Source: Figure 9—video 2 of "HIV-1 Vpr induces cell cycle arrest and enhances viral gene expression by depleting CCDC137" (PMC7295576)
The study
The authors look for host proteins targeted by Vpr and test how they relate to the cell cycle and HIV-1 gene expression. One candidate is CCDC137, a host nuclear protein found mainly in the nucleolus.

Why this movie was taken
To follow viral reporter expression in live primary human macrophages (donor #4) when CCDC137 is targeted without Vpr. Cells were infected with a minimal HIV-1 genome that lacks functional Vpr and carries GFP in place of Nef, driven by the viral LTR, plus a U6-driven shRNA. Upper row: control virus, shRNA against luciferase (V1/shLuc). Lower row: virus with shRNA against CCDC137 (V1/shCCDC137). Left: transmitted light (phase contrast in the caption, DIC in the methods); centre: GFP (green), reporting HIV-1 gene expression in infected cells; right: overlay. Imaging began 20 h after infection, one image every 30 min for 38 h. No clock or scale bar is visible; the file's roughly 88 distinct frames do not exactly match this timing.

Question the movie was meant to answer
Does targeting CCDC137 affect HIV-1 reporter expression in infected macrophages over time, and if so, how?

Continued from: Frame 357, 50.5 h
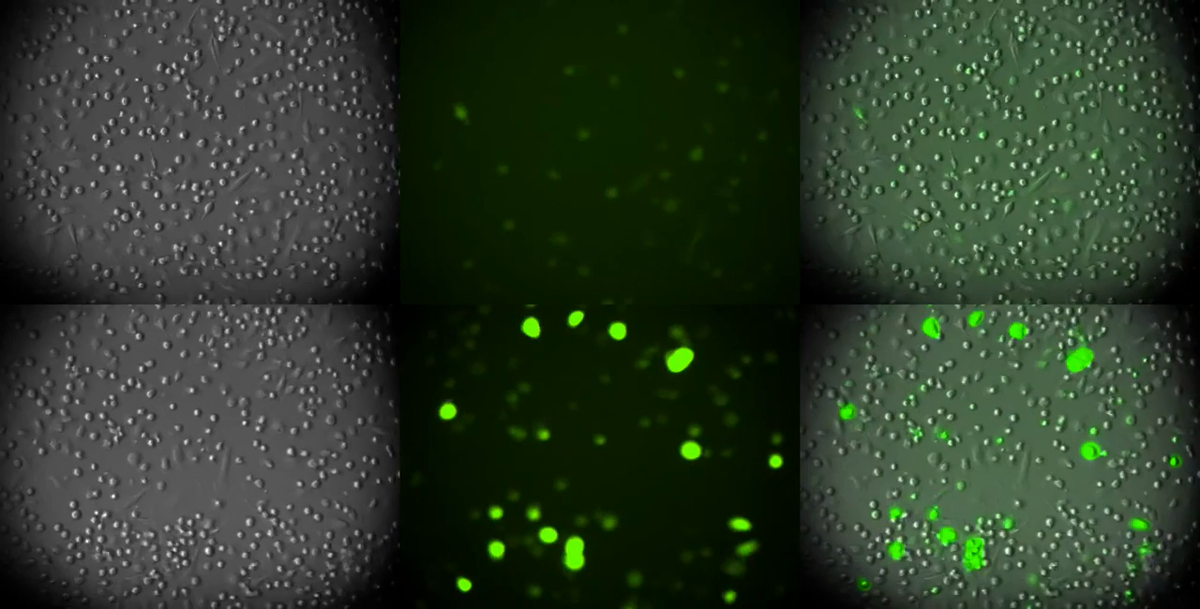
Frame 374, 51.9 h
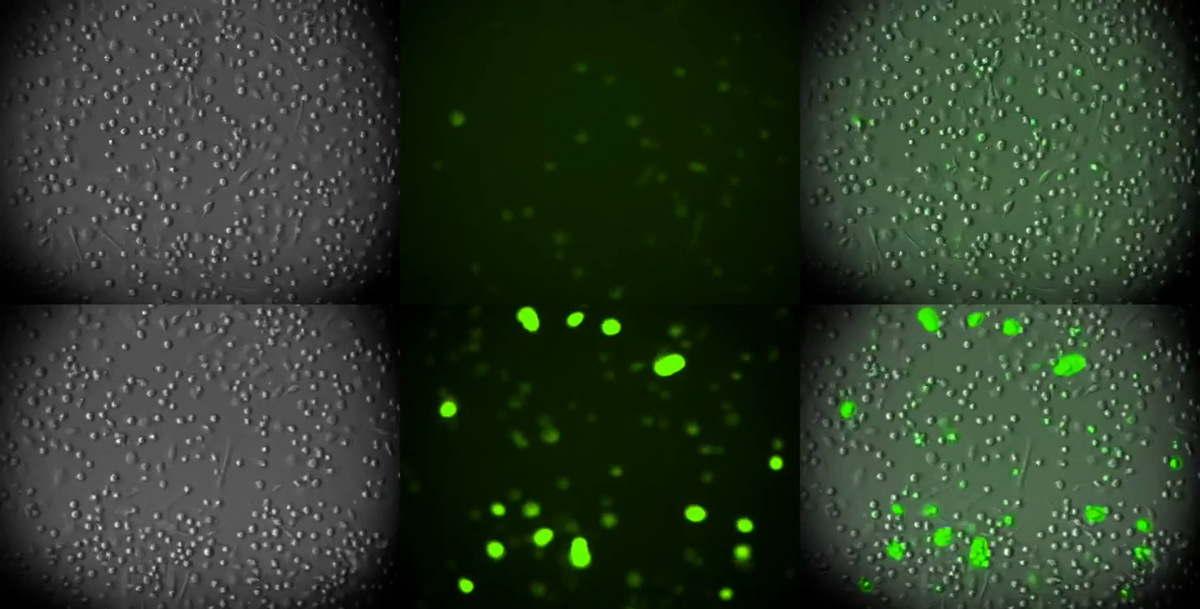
Macrophages carrying shCCDC137 keep their high GFP load, and this interval shows changes in attachment and shape rather than new viral output. The bright round cell right of centre holds its place until 51.7 h. By 51.9 h it is gone from there, and a similarly bright cell sits several cell diameters lower. This is most likely the same cell, as none was seen entering. Its neighbours stay put, so a loosely attached cell that let go and rolled explains the jump better than crawling.

Near the lower right edge, two elongated cells round up by 51.0 h, and the dimmer one brightens, probably by concentrating existing GFP. A weak mid-field cell does the reverse, broadening and fading. The largest upper cell stretches sideways. In the lower cluster, the pressed pair's waist becomes less distinct, so close overlap remains likely but fusion is harder to exclude.

The most visible shLuc cell lengthens, then rounds up. Control expression stays low, and neither culture shows obvious loss.

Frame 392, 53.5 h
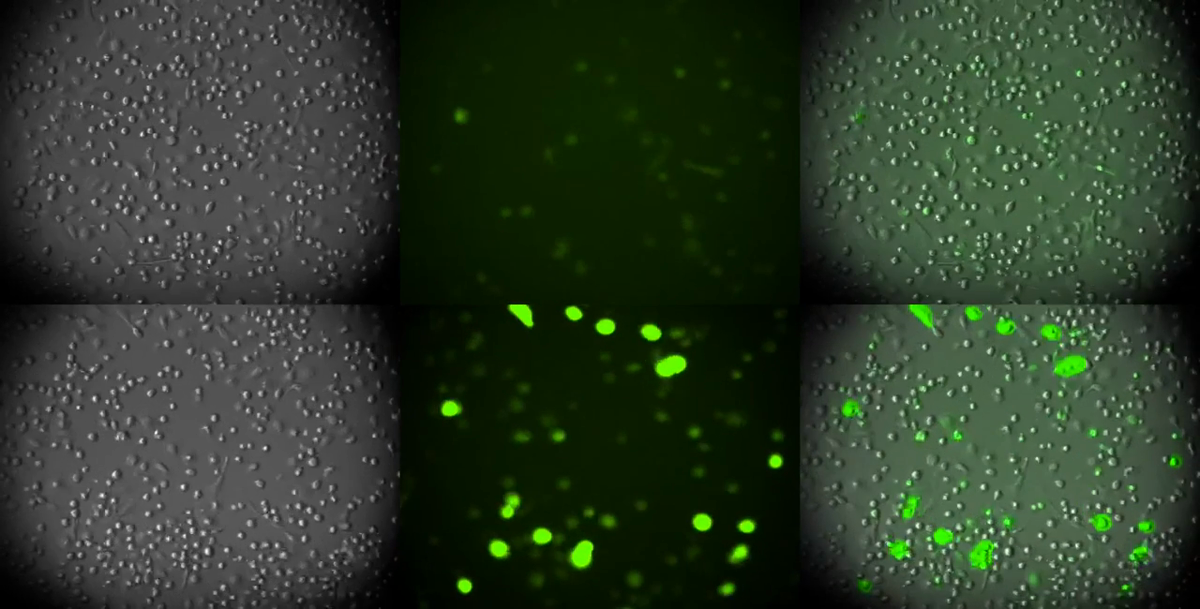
Macrophages carrying shCCDC137 keep their high GFP load, and crawling in and out of view changes the bright population more than new expression does. One already bright cell shows its edge at the upper boundary at 52.4 h and lies fully inside by 53.0 h, so it migrated in rather than switching on. The cell that had returned there becomes wedge-shaped and starts leaving again, narrowing to a point at its rear, which fits renewed polarity against a lingering attachment.

The largest upper body shows a waist from 52.4 h and is two-lobed at 53.5 h. No second bright cell was seen joining it, so one spread, lobed cell explains it at least as well as two overlapping cells. The lower pressed pair again shows a notch but has now stayed together for four hours, far longer than earlier contacts. Firm adhesion or fusion are both possible; the notch alone cannot decide. To its left, a dimmer cell moves up to a brighter one, and they touch by 53.5 h, still distinct. The weak mid-field cell re-compacts and brightens, consistent with concentration.

Control expression stays low; one faint cell there is a thin spindle. Neither culture shows obvious loss.

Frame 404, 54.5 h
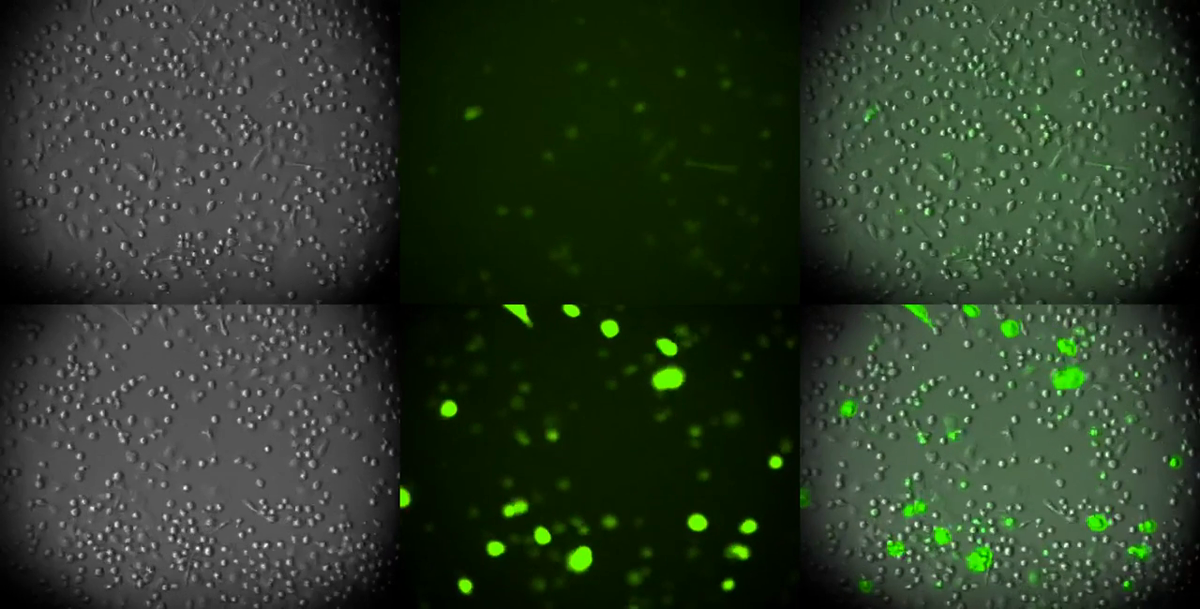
Macrophages carrying shCCDC137 keep their high GFP load, and their signal changes again follow shape and position. The weak mid-field cell gives the clearest case: it swells into a broad, dim disc by 54.0 h and is compact and brighter again by 54.5 h. Stable GFP cannot be lost and remade that fast, so spreading and contraction, or lifting out of focus, explain it better than promoter switching.

The dimmer cell that had touched its brighter partner separates by 54.0 h and rejoins it by 54.5 h, another transient contact rather than fusion. Near the upper edge, a bright round cell elongates and moves toward the large two-lobed body, which lengthens, then shortens with its outline still uneven, leaving one or two cells unresolved. The wedge-shaped cell slides further out, its rear thinning, while an already bright cell enters at the left edge.

Among the shLuc macrophages, the faint spindle extends into a longer, thinner process, and the most visible cell shifts and elongates. Control expression stays low, and neither culture shows obvious loss.

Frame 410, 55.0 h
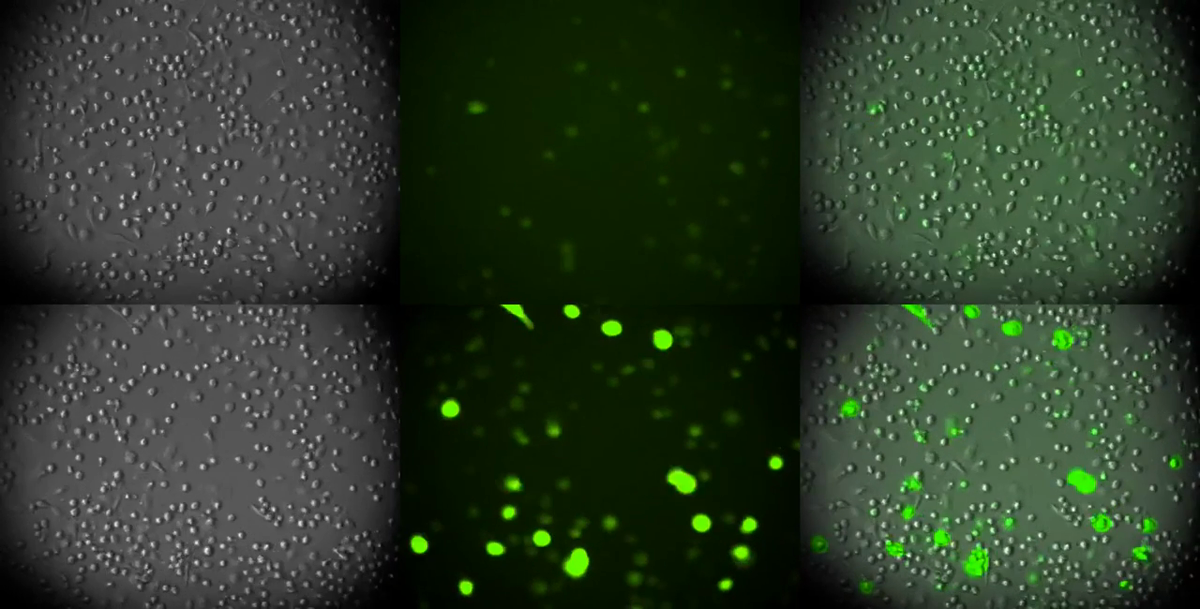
Macrophages carrying shCCDC137 keep their high GFP load, and the main event is a change in attachment. The large two-lobed body near the upper edge vanishes from its place, and a matching one appears about nine cell diameters lower, turned to a new angle. Nothing like it entered from an edge, so this is most likely the same body, which let go and rolled or drifted, much like the cell that jumped by 51.9 h. At the new site transmitted light shows almost no cell outline, which fits a body lifted above the layer. Its lobes travelled together with a clear waist, so it is either two firmly adherent cells or one large lobed cell. The bright cell that had been approaching it rounds up and stays behind.

The cell that entered at the left edge now lies fully inside and lower down. Farther right, the touching pair separates again into two unequal cells, another transient contact.

Among the shLuc macrophages, the long thin spindle is replaced by a compact, brighter cell at one of its ends, most likely the same cell after retraction, again showing that rounding concentrates its GFP. Control expression stays low, and neither culture shows obvious loss.

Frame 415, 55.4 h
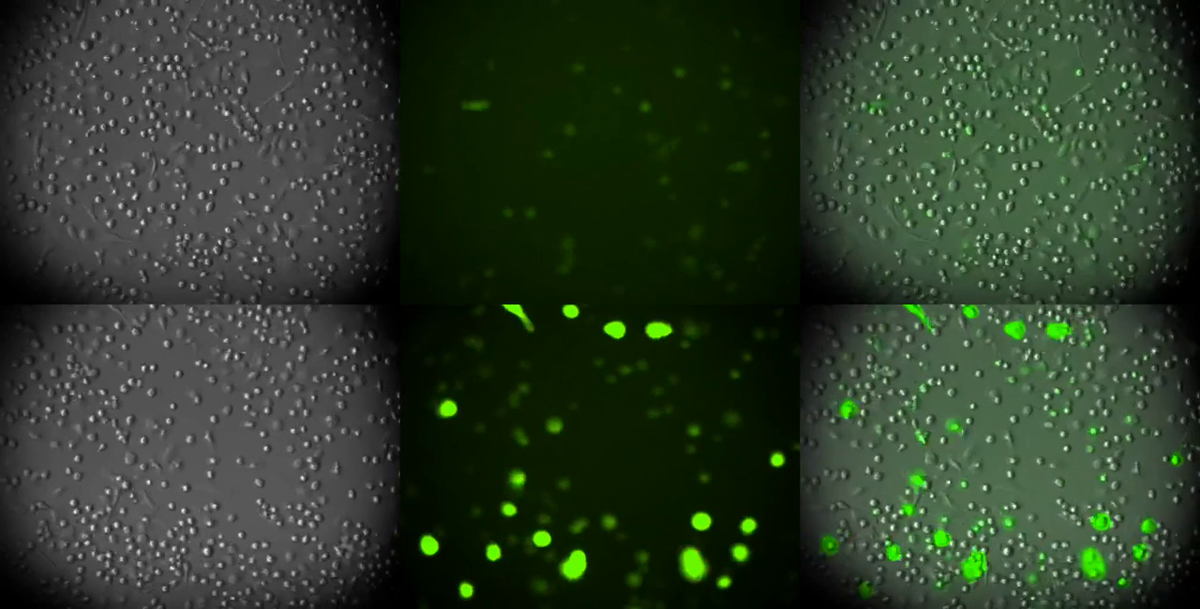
The large two-lobed shCCDC137 body is still loose rather than re-attached. It leaves the place it reached by 55.0 h, and a matching large, bright body now lies several cell diameters lower, past a bright round cell that barely moves. Two successive displacements in the same direction, with neighbours holding their places, fit a weakly attached body carried by flow or gravity better than crawling. Its outline is now closer to one oval with a blurred fringe, so the waist has weakened as evidence for two cells; rotation or lifting out of focus could hide it.

Near the upper edge, the round cell it left behind stretches sideways and draws out a short point, while its neighbour also tapers, showing active reshaping. The wedge-shaped cell stays tethered by its narrow rear.

The most visible shLuc macrophage flattens into a thin, dimmer spindle, probably spreading its GFP thinner. Control expression remains low, and neither culture shows obvious loss.

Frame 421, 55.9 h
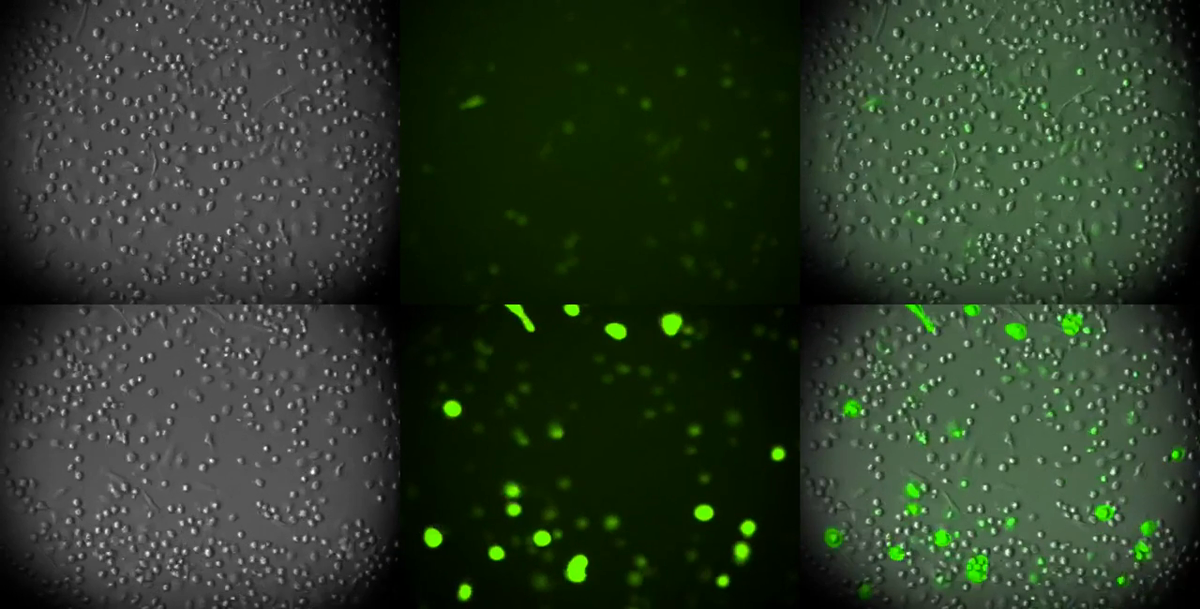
The large, loose shCCDC137 body has now disappeared from view, most likely carried out across the lower edge. It had already shifted twice in that direction, and another step of similar size would take it out of the field while its bright neighbours barely move. Lysis with GFP release or lifting far out of focus could also remove it, so the loss of this signal should not be read as the LTR shutting off.

Near the upper edge, the cell that had stretched sideways gathers into a compact, broad body, probably by actomyosin contraction. The wedge-shaped cell's faint rear point becomes blunt and brighter, so cytoplasm probably still reaches the tether. In the lower cluster, a notch is clearer again in the joined body, but the two lobes still move as one and small round cells remain gathered over them, so stable adhesion and fusion are not separated. To its left, a dimmer cell closes in on its brighter neighbour.

The shLuc spindle shortens slightly and tilts. Control expression stays low, and neither culture shows widespread loss.

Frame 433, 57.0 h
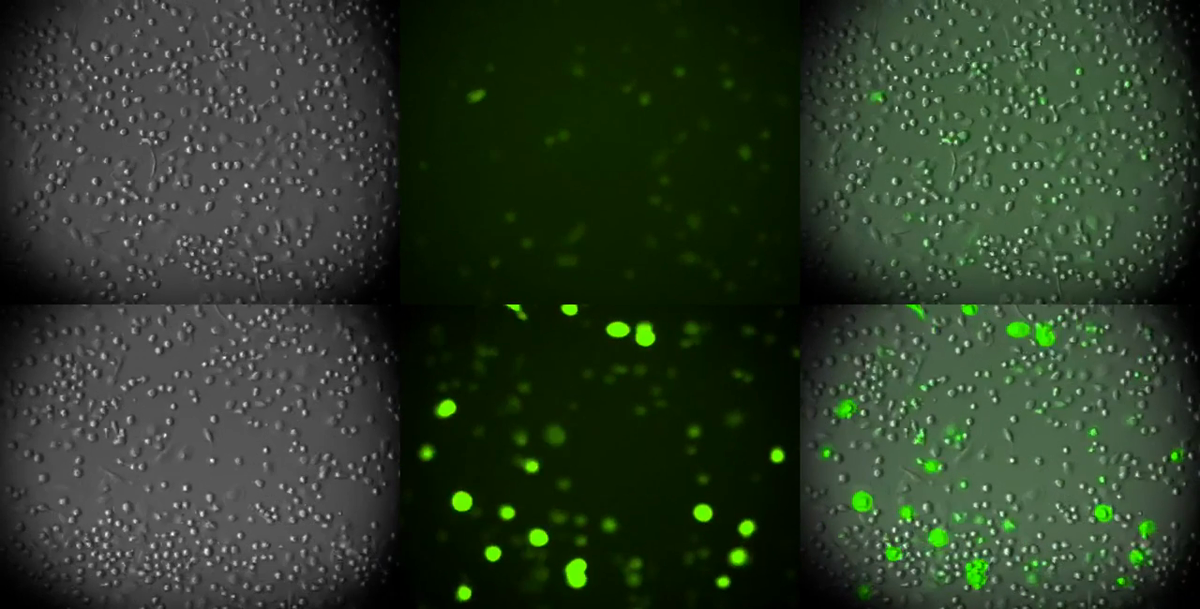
Macrophages carrying shCCDC137 keep their high GFP load, and the interval again shows cells detaching, pairing and reshaping without a clear rise in viral output. The wedge-shaped cell's rear shortens by 56.5 h and is only a thin point with a dim end by 57.0 h. This time the rear appears to follow the body out of view, probably as its old attachment weakens, unlike the earlier return to its tether.

The compact cell near the upper edge broadens at 56.5 h, then lies against its bright neighbour at 57.0 h, with a dimmer cap that could be an overlapping cell or a spread edge. In the pair farther down, the upper cell moves away and looks compact and brighter, while its partner stays. The weak mid-field cell swells and dims again, repeating its reversible cycle. A moderately positive cell near the left edge probably migrated in.

The shLuc spindle shortens and brightens, fitting concentration of existing GFP. Control expression stays low, and neither culture shows widespread loss.

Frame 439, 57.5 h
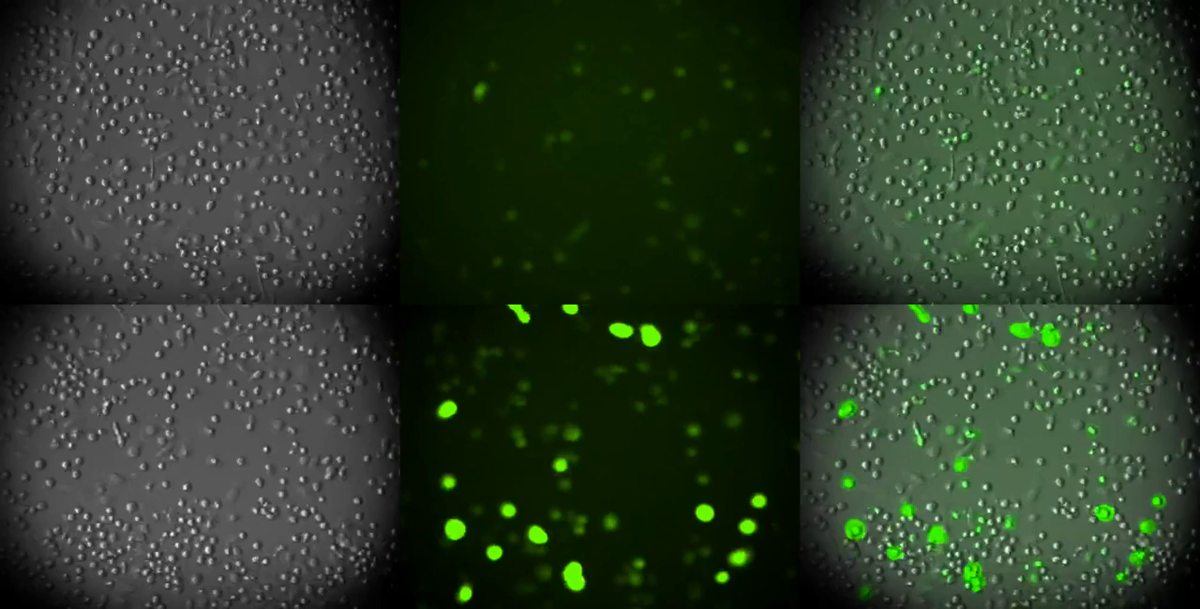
Macrophages carrying shCCDC137 keep their high GFP load near the end of imaging, but many are still changing place or shape. The wedge-shaped cell's rear, a thin point at 57.0 h, is now a thick, bright process reaching further into the field. This corrects my reading that the rear was following the body out: cytoplasm has probably flowed back toward a surviving attachment, or the cell is reversing polarity.

At least four bright cells shift by one to several diameters, in different directions, while close neighbours stay put. That rules out whole-field drift and fits fast crawling or weak adhesion. In the upper pair, the dimmer cap brightens and blends into its bright partner with a slight notch, so overlap or retraction of a spread edge both remain possible. The weak mid-field cell probably compacts again.

The most visible shLuc macrophage rounds up with little net gain. The expression gap persists and neither culture shows widespread loss, but unequal viral dose remains unresolved.

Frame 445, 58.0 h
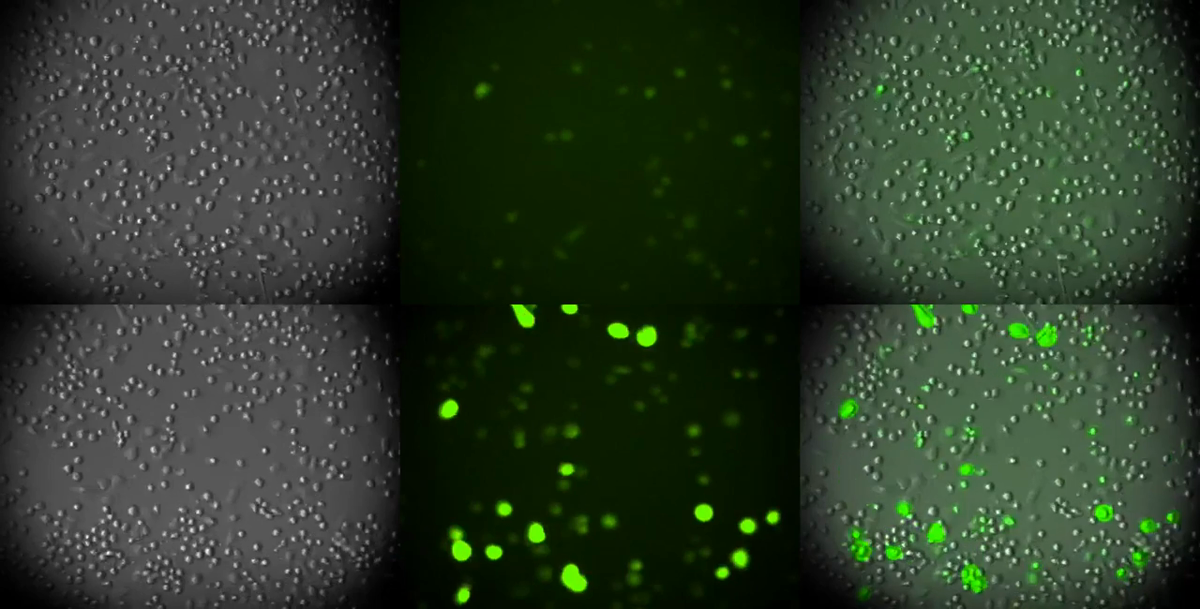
Macrophages carrying shCCDC137 end the movie with high GFP loads and are still reshaping and moving. The wedge-shaped cell's rear process fills into a broad, club-shaped body inside the upper edge. This supports cytoplasm returning toward a surviving attachment, as in that region at 50.5 h, though reversed polarity would look the same.

Near the lower left, a smaller bright cell leaves its place and a slightly dimmer one now touches the large cell, which has itself shifted away. It is probably the same cell, either crawling or loosely attached. The brighter partner of the upper pair becomes rounder and loses its notch, favouring retraction of its own spread edge over a second overlapping cell.

The shLuc macrophages end with about 35 weakly positive cells, up from two at 20 h, so the control virus also expresses, slowly. The shCCDC137 field has about 60, fewer than twice as many, yet at least 16 times the summed GFP, with saturation hiding more. The gap therefore lies mainly in output per cell. It appeared early and kept growing in absolute terms after 35 h, which fits CCDC137 restraining HIV-1 expression. This movie alone shows neither knockdown nor matched viral dose. Neither culture shows widespread loss.

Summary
HIV-1 must express its genes in an interphase macrophage nucleus. LTR-driven transcription, known from other work to be amplified by Tat, makes the GFP seen here, while the same provirus makes the shRNA. At 20 h two shLuc cells are barely positive, whereas a scattered minority of shCCDC137 cells already glow. shCCDC137 positives rise to about 36 by 25 h, 50 by 35 h and 60 at the end. After 25 h most of the gain is rising output per cell. It is fastest before 35 h but continues: total GFP more than doubles between 35 and 58 h, partly by migration into view, and display saturation hides some of it. Some cells followed in the field double their GFP after 41 h.

Control cells climb slowly, to about 35 weak positives, and their brightest cell gains nearly threefold after 33 h. Many cells in both cultures round up early. Later brightness changes mix real synthesis with rounding, spreading, crawling and detachment, such as the large body that jumps at 55.0 h. Neither culture shows widespread loss, so highly expressing macrophages persist and stay motile.

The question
Largely yes. Macrophages given the CCDC137 shRNA show earlier and much stronger HIV-1 reporter expression without functional Vpr. At 58 h positive cells differ less than twofold, but summed GFP differs at least 16-fold, so the effect is mainly output per cell. The companion movie from donor #3 shows the same contrast, again already present in its first image. This fits CCDC137 normally restraining expression.

The cause is less secure. Each movie shows one field per condition, without knockdown measurement or proof of matched viral dose. The difference already present at 20 h could partly reflect dose, and GFP cannot separate transcription from later RNA or protein steps.

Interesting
1. shCCDC137 cells split into bright and dim: about 17 reach display saturation by 58 h while most stay dim. In other HIV-1 systems, LTR toggling with Tat feedback makes such ON-OFF patterns (PMC5646755); uneven knockdown, provirus number or integration site could add to it. I am fairly sure of the pattern, not the cause. Test: single-cell CCDC137 staining with viral RNA FISH and provirus counts.

2. Large bright bodies are not all alike. Several cover a single ordinary round cell, so saturated glow exaggerates size. The lower pair stays joined from 49.5 h to the end beneath about ten small round cells, whereas the body that jumps at 55.0 h has almost no outline in transmitted light. Clustering, fusion and lifting out of focus all remain possible; confidence is low. Test: unsaturated confocal imaging with membrane and nuclear labels, and mixed differently labelled cells.

3. The shCCDC137 culture becomes crowded toward the lower side of the field: about 40% more cells lie in the lowest quarter at 58 h than at 20 h, many GFP-negative, with far less change in the control. Flow on weakly attached cells is likely; attraction by secreted signals is possible. I am moderately sure of the redistribution. Test: track cells in several fields and rotated dishes, with uninfected controls and conditioned medium.

